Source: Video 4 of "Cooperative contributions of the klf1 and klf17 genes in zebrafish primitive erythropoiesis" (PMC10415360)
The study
The authors use CRISPR-Cas9 to make zebrafish lacking klf1, klf17 or both. These two genes encode Krüppel-like transcription factors expressed in the embryonic region where primitive red blood cells are produced. They compare blood formation and circulation in the mutants and in wild-type embryos.

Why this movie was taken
It is one of four matching movies of blood circulation in the trunk at 48 h postfertilization (wild-type, klf1 mutant, klf17 mutant, double mutant). This one is the klf1-klf17 double mutant. It is a single-panel transmitted-light view of a live embryo, with no fluorescent marker visible; the methods say fish were anaesthetised with tricaine and mounted in 3% methylcellulose. Most circulating blood cells at this stage are primitive red blood cells. The file has 41 frames of 800 by 600 pixels; the frame interval and scale are not given, and no clock, scale bar or label is visible in the frames supplied.

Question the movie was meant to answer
Are blood cells seen circulating in the trunk of this embryo, and if so, where, how many and how do they move?

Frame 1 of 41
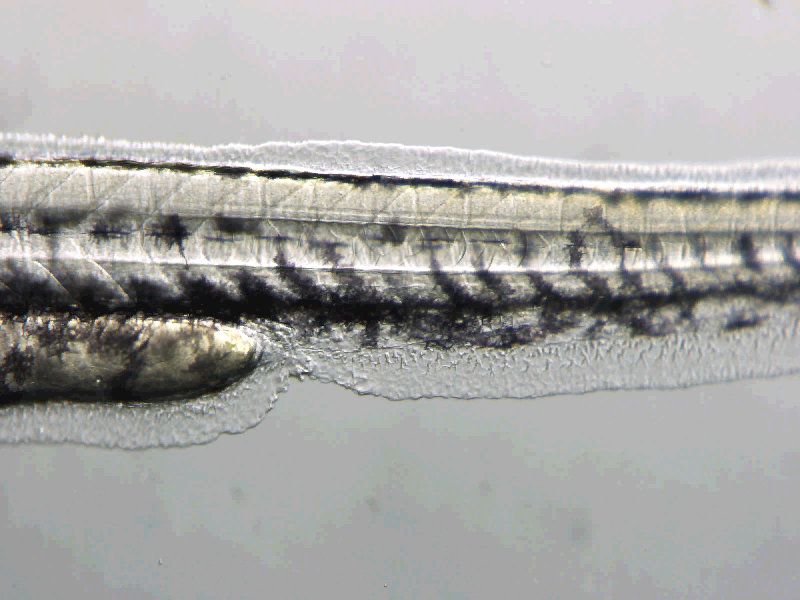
The trunk and tail of this double-mutant embryo form a circulatory loop, and the question is whether red cells travel around it. In zebrafish generally, the heart drives blood tailward through the dorsal aorta, just beneath the notochord. Blood returns headward through the caudal vein plexus and posterior cardinal vein, with side branches through intersegmental vessels between the somites. Primitive red cells arise mainly in the intermediate cell mass and normally enter this loop at about 24 h. Klf1 in vertebrates activates globin and red-cell membrane and cytoskeleton genes, so losing klf1 and klf17 could reduce the number of cells, their maturation or their survival.

The body plan looks well formed: the notochord, the segmented muscle and the thin fin folds are all present, and the yolk extension ends near the anus, placing the head to the left. Gross axial failure is therefore an unlikely cause of any circulation defect here. Melanophores cover much of the axial vessels, but three windows stay open: the somite boundaries above the notochord, where intersegmental vessels run, the strip of aorta just under the notochord between melanophores, and the caudal vein plexus behind the anus. The mottled detail in these windows could be blood cells or fixed tissue. One still frame cannot establish flow, or its absence; displacement between frames must.

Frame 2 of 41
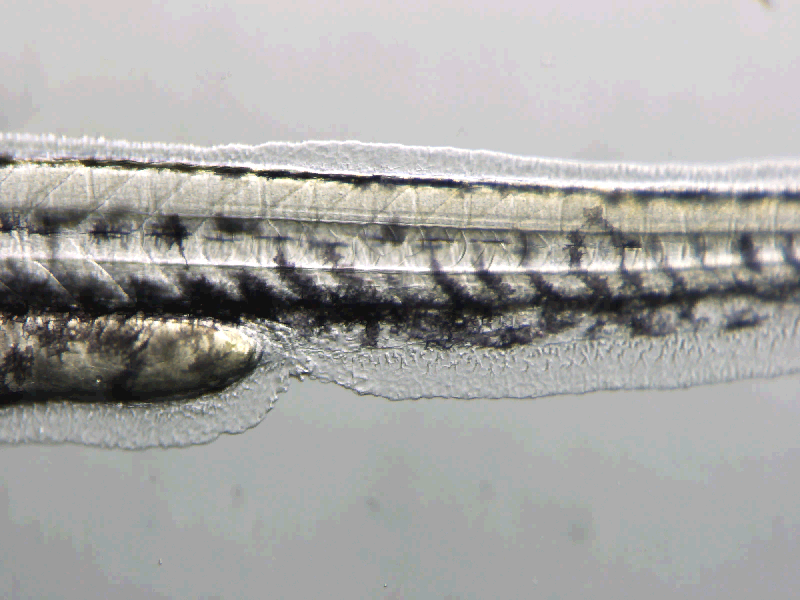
Blood is circulating in the double-mutant trunk. In the aorta just under the notochord the mottling shifts tailward, and near the tail the stream in the caudal vein shifts headward by about a quarter of a somite in this one step. The heart must therefore be driving flow around the whole loop, although it is out of view.

The sparse cells are easiest to follow in the intersegmental vessels. At the fourth somite boundary behind the anus a single cell moves down from the top of its vessel toward the axial vessels, as in a vessel draining to the vein. Another creeps down the first vessel behind the anus. The small dark spot that appears between two melanophores toward the tail tip lies in the moving venous stream, so it is probably a passing cell. Somites and melanophores hold still, so this is blood moving and not the body twitching. The cells are probably mostly primitive red cells, though no marker identifies them.

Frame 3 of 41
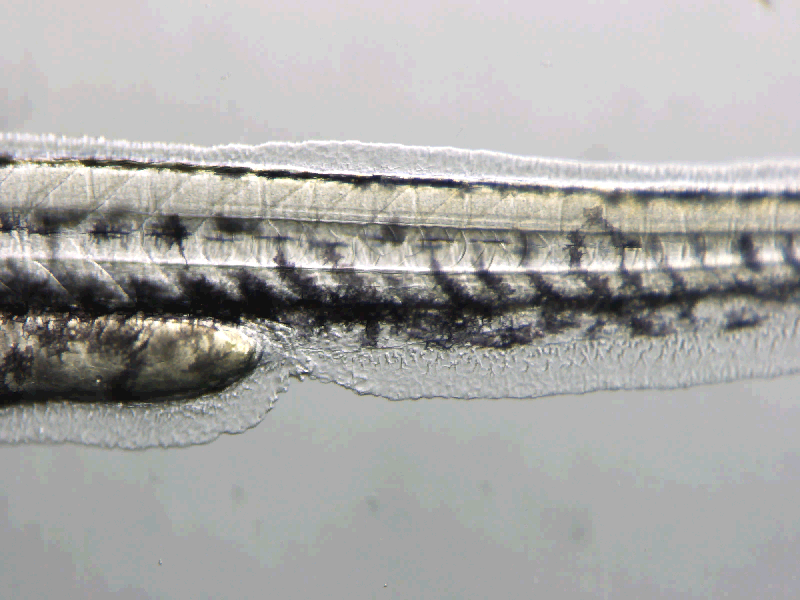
The double mutant keeps delivering single cells through its intersegmental vessels. The cell in the fourth vessel behind the anus moves a further step down its boundary, and a new cell starts down the fifth. Draining vessels like these carry blood from the dorsal longitudinal vessel back toward the vein. Beneath them the aorta moves tailward and the tail vein headward, by roughly a third and a quarter of a somite per frame.

The two directions in parallel vessels separate blood flow from image flicker, which has no consistent direction. The small dark spot toward the tail tip loses its outline because the plexus around it is in constant motion; with cells this close together there, one cannot be matched with confidence from frame to frame. Most intersegmental vessels hold no visible cell at this moment, a first hint that red cells are sparse.

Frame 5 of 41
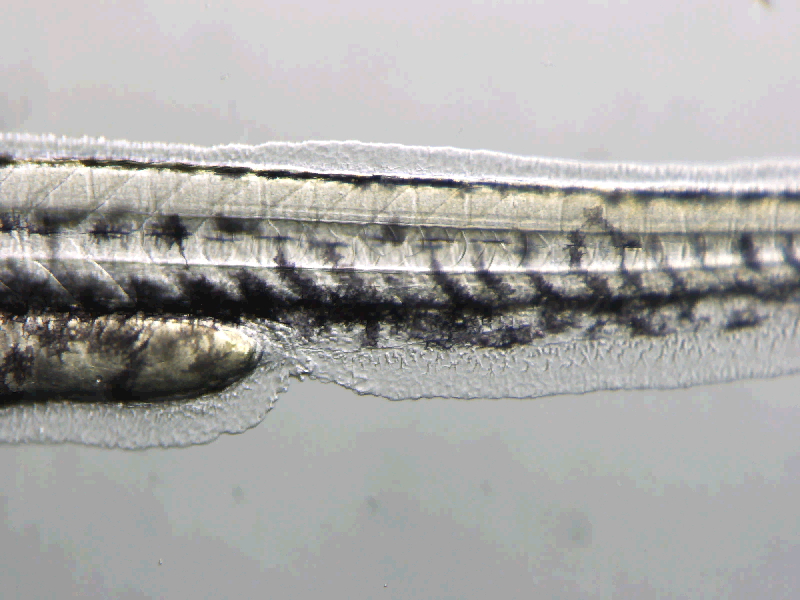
Cells now travel in both directions across the double-mutant somites. Just headward of the anus level a cell climbs its intersegmental vessel toward the back, as expected where a vessel is fed by the aorta. The cells in the fourth and fifth vessels behind the anus continue down toward the axial vessels, as in venous drainage. In zebrafish generally the trunk ends up with roughly equal numbers of arterial and venous intersegmental vessels (PMC6737902), and this movement shows that the double mutant has working examples of both.

Other cells hardly move. The one in the first vessel behind the anus creeps, and one farther headward is stationary. This suggests low local flow or cells catching in narrow vessels while the aorta runs freely. The caudal vein plexus continues to shift headward, so the venous return is not stagnant.

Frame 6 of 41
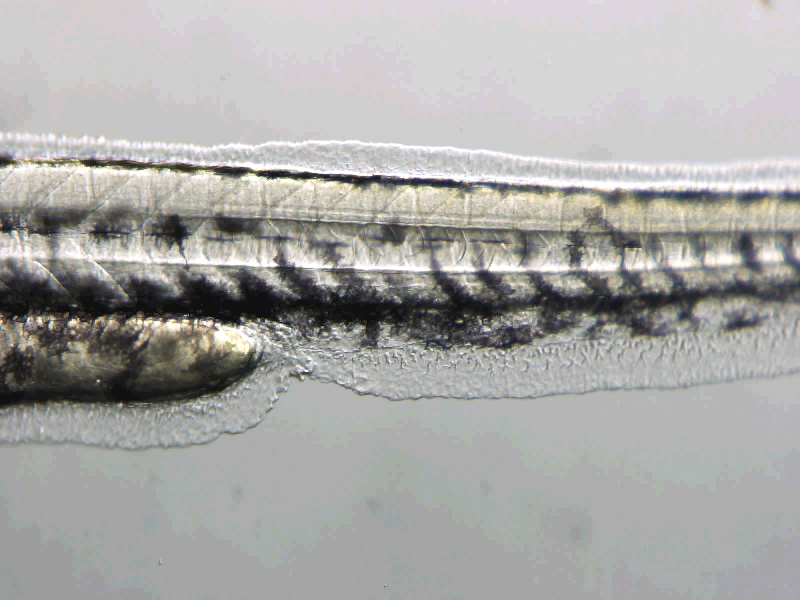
The double-mutant circulation continues in all three vessel beds. The cell just headward of the anus level climbs close to the top of its intersegmental vessel, while the cell in the fifth vessel behind the anus moves down. Along the strip immediately under the notochord, aortic blood shifts tailward by about a third of a somite, and near the tail the vein shifts headward.

Aortic blood outruns most of the intersegmental cells, as expected when a wide artery feeds thin side branches of higher resistance. Cells fill and leave the plexus gaps between frames, so that texture does shimmer, as it should in a perfused vein. What stands out is the spacing above the notochord: cells travel singly, and many vessels are empty of visible cells. That fits fewer circulating red cells, not arrested flow.

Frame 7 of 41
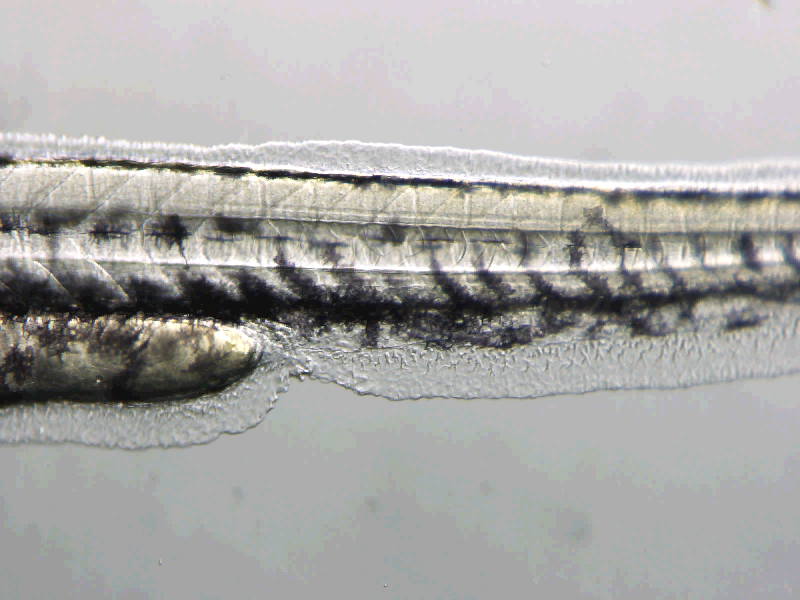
Aortic blood in the double mutant speeds up, moving tailward by about half a somite in this step compared with about a third in the step before. This is probably a heartbeat reaching the tail, because the shift is along the vessel and the surrounding muscle stays still. The heart is therefore likely to be pumping, though a single surge cannot give a rhythm.

The cell that climbed the intersegmental vessel just headward of the anus level reaches the dorsal side, where the dorsal longitudinal vessel would take it on. In the fifth vessel behind the anus the descending cell keeps going. The cell in the first vessel only creeps despite the aortic surge, so narrow or poorly fed side branches pass on little of it. Red cells are few, but the circuit is open from aorta to the back and down again.

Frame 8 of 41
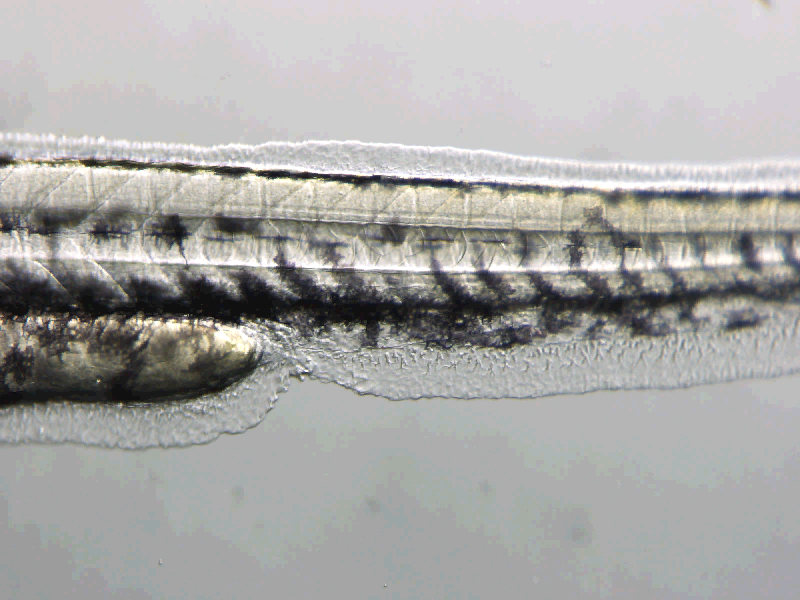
The double-mutant aorta carries its blood tailward at about half a somite per frame, so the fast phase that began in the previous step continues. Against this, a single cell is now seen low in the fourth intersegmental vessel behind the anus, on its way down toward the axial vessels, and the cell in the fifth descends a little. The creeping cell of the first vessel gains almost nothing.

In the caudal vein plexus, bodies next to the pigment trade places as the stream shifts headward, which is venous return and not flicker. Each intersegmental vessel that carries anything usually holds only one or two cells. The reduced factor therefore seems to be the number of cells, probably because primitive red cells form, mature or survive poorly without klf1 and klf17; the movie cannot choose among those.

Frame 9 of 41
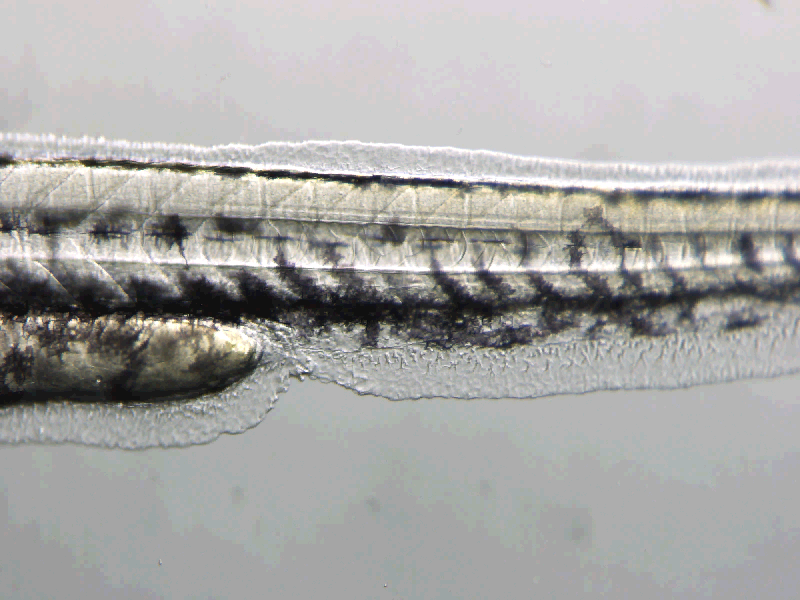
Several double-mutant intersegmental vessels drain at once. A cell moves down low in the fourth vessel behind the anus, another runs down the second vessel headward of the anus level, and a new one appears near the top of the sixth. Together they return blood from the back toward the vein, while aortic blood below still moves tailward, now a little slower than in the two preceding steps.

The fine grain is redrawn across the embryo and medium by compression, but that change has no direction, whereas these bodies each advance along a vessel. Cells in neighbouring vessels differ widely in speed, from rapid to almost still. Flow is therefore distributed unevenly among the side branches, possibly because resistance differs or because a lone cell briefly plugs a narrow lumen.

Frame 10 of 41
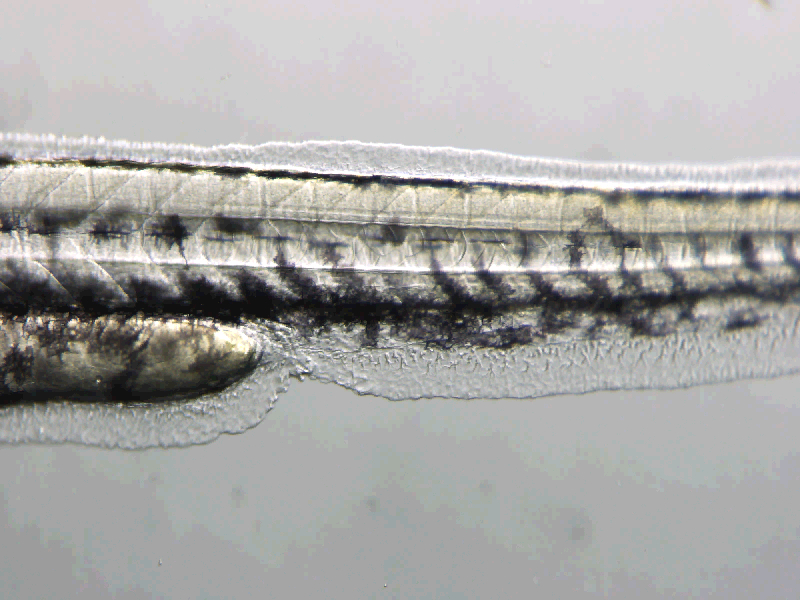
Venous drainage continues in the double mutant: the cell in the second intersegmental vessel headward of the anus level and the one low in the fourth vessel behind the anus both move down another step toward the axial vessels. A cell in the third vessel behind the anus, nearly still until now, begins to descend too.

Aortic blood keeps going tailward but has slowed to about a third of a somite per frame, which fits the end of one heartbeat's push. The mottling next to the ventral melanophores changes because cells are passing through the caudal vein plexus. Flow thus persists between surges, and the few cells present are being recycled. This embryo has sparse blood cells, not a still circulation.

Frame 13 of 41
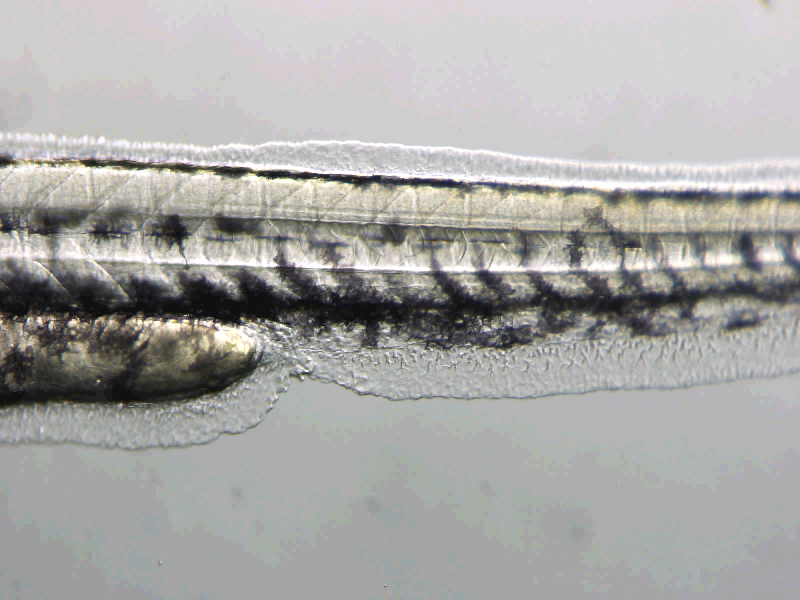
The double mutant's aorta and vein supply the somites one cell at a time. A cell enters the third intersegmental vessel headward of the anus level and then dawdles near its base. Another enters the third vessel behind the anus from below, just as an earlier cell descends along the same boundary. The fifth and sixth vessels each carry a cell downward.

Two cells moving in opposite directions at one boundary are probably in separate vessels, on the left and right sides of the body, which overlap in this view. Aortic blood is slowest early in this interval, about a quarter of a somite per frame, and quickens again by its end, so flow is pulsatile. The well-formed tissue is understandable: zebrafish lines deficient in red cells can survive to the larval stage (PMC10281259), and this embryo is still perfused.

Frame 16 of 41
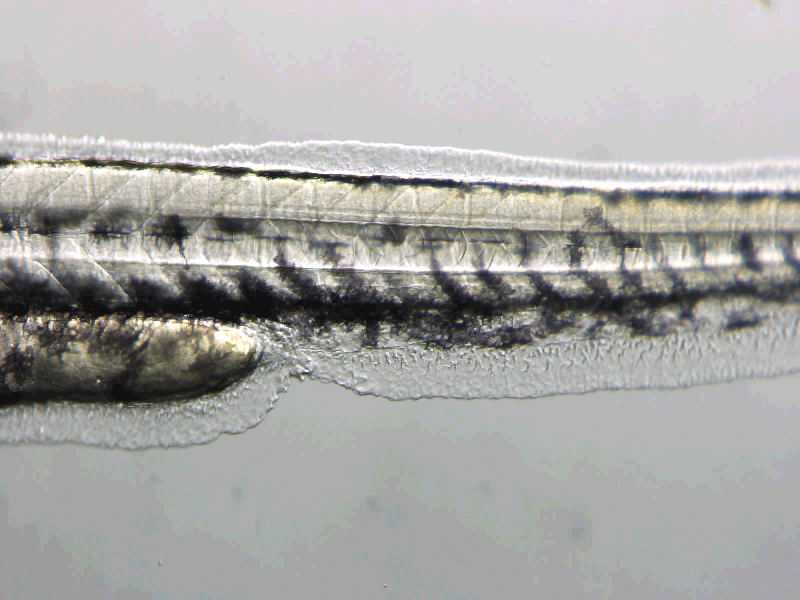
A cell shoots up the third intersegmental vessel behind the anus and passes another that is moving down the same boundary. In three frame steps the rising cell covers about half of the vessel's height, while the descending one moves only about a tenth. They are probably in an arterial vessel on one side of the body and a venous vessel on the other, seen in overlay.

In the double-mutant aorta the tailward stream surges again, to more than half a somite per frame, and then slows. A second surge with the same profile as the earlier one makes a heartbeat the likely cause. The fifth and sixth vessels, and one farther tailward, also carry single descending cells. The somite boundaries thus give the clearest count of cells in this embryo: few, but moving.

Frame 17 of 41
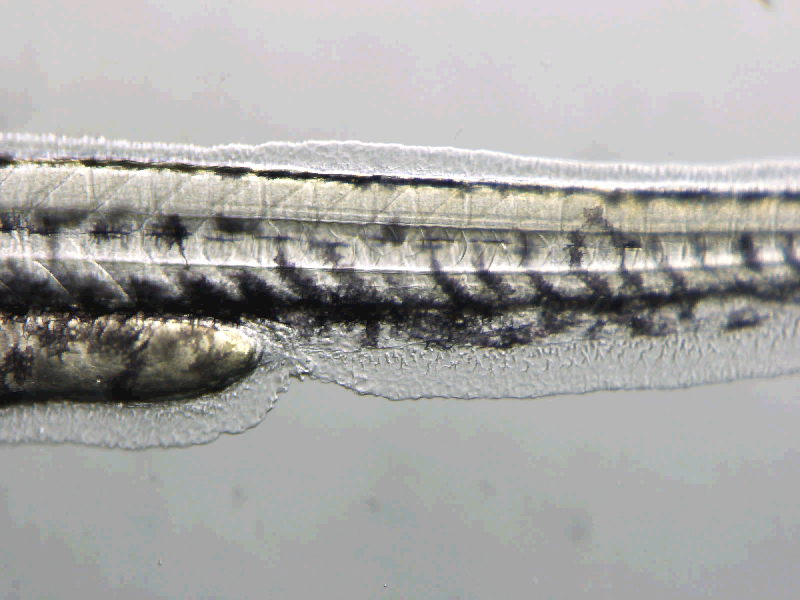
The rising cell in the third intersegmental vessel behind the anus nears the top of its vessel, and the descending cell at the same boundary sinks slightly. Headward of the anus, the cell that had paused near the base of the third vessel starts upward quickly, so a lone cell can be held and then released. That may reflect a narrow entry from the aorta or a passing change in pressure.

Aortic blood moves tailward at about a third of a somite per frame, slower than during the last surge, and the tail vein moves headward. Compression redraws the grain across the whole image here, but these directed steps follow the vessels. The double mutant therefore has an intact path from aorta to back, used by few cells.

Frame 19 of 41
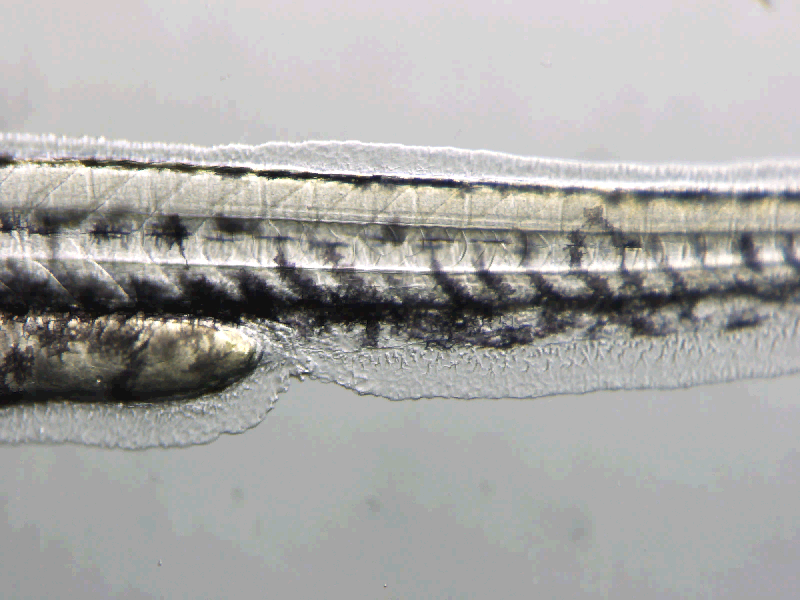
The cell that climbed the third intersegmental vessel behind the anus reaches the back and turns tailward into the dorsal longitudinal vessel. This traces a junction the still image could not show: blood leaves the aorta, climbs between the somites and enters the vessel along the back. The formerly paused cell headward of the anus also continues its climb.

Aortic flow drops to its slow phase, about a quarter of a somite per frame, without stopping. Near the tail a dark, cell-dense stretch of aortic blood begins to advance tailward, followed by sparser blood. Double-mutant blood is therefore unevenly filled with cells. The vessels themselves connect as they should, so a failure to build them does not explain the scarcity of cells in the branches.

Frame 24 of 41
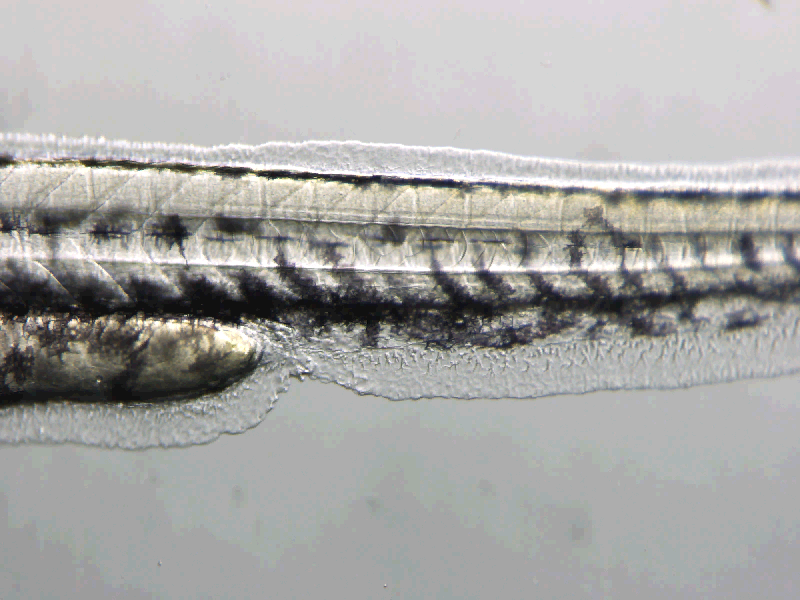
One cell travels most of a somite length tailward along the dorsal longitudinal vessel, toward the fourth intersegmental vessel behind the anus. Meanwhile new cells climb the fourth and third vessels, and the slow descender in the third finally reaches the level of the axial vessels. The double mutant thus shows arterial feed, a dorsal connection and venous drainage running at once.

In the aorta near the tail, a dark cell-rich stretch sweeps tailward, speeds up to more than half a somite per frame and slows again. It is the third such surge, about seven frames after the second, as a regular heartbeat would produce. The caudal vein plexus returns cells headward throughout, so no pooled blood is seen because blood is flowing. Few cells occupy each branch, which fits a red-cell shortage, probably from impaired production, maturation or survival without klf1 and klf17.

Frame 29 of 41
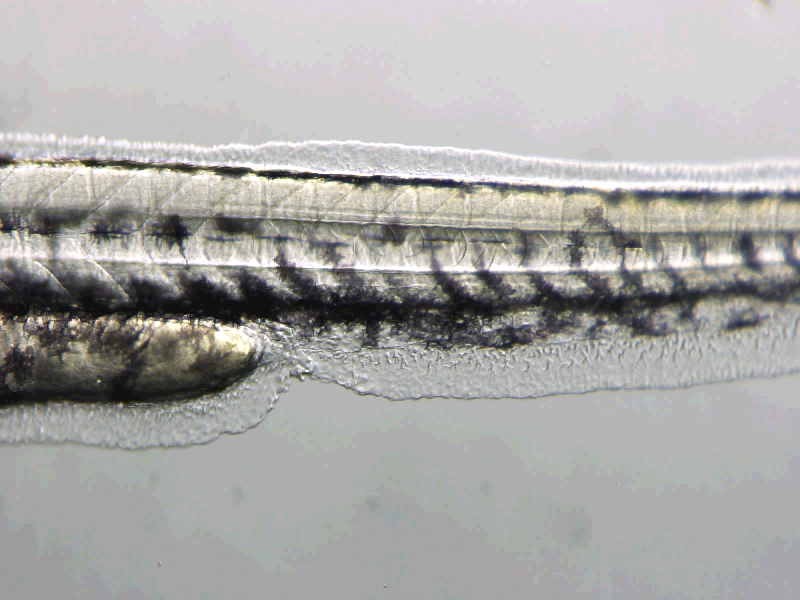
The cell moving along the dorsal longitudinal vessel reaches the fourth intersegmental boundary behind the anus and a cell there then descends, probably the same one. At that boundary a second cell rises and turns tailward along the back. The overlap again suggests a feeding vessel on one side of the body and a draining vessel on the other. Headward, two cells follow each other down the second vessel, while another climbs the vessel beside the anus.

Aortic blood slows to a quarter of a somite per frame and then surges to more than half, the fourth surge in the movie. The surges recur about every seven frames, so the heartbeat is visible as pulsatile flow even though the vessel walls show no clear movement. The unknown frame interval prevents a rate in beats per minute.

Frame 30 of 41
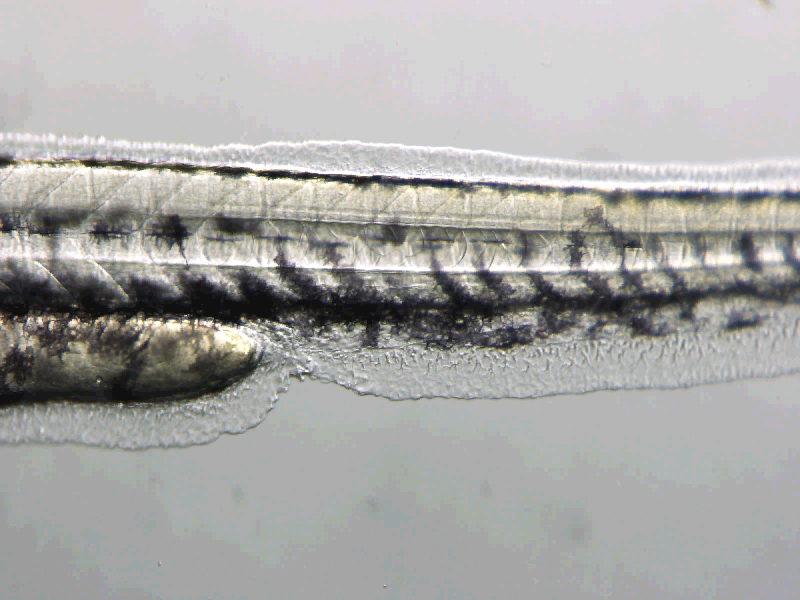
In a single step several double-mutant cells advance along separate vessels. At the fourth boundary behind the anus one cell moves down and another moves up from below, while two more travel tailward along the dorsal longitudinal vessel. Headward of the anus, cells continue down the second vessel and up the one nearest the anus.

The aorta moves tailward by about two-fifths of a somite, between its fast and slow phases. One step is enough to see circulation because cells in several vessels move in different, vessel-specific directions, which compression noise cannot mimic. The count remains small: most boundaries contain one visible cell or none, as expected if the embryo has few primitive red cells to circulate.

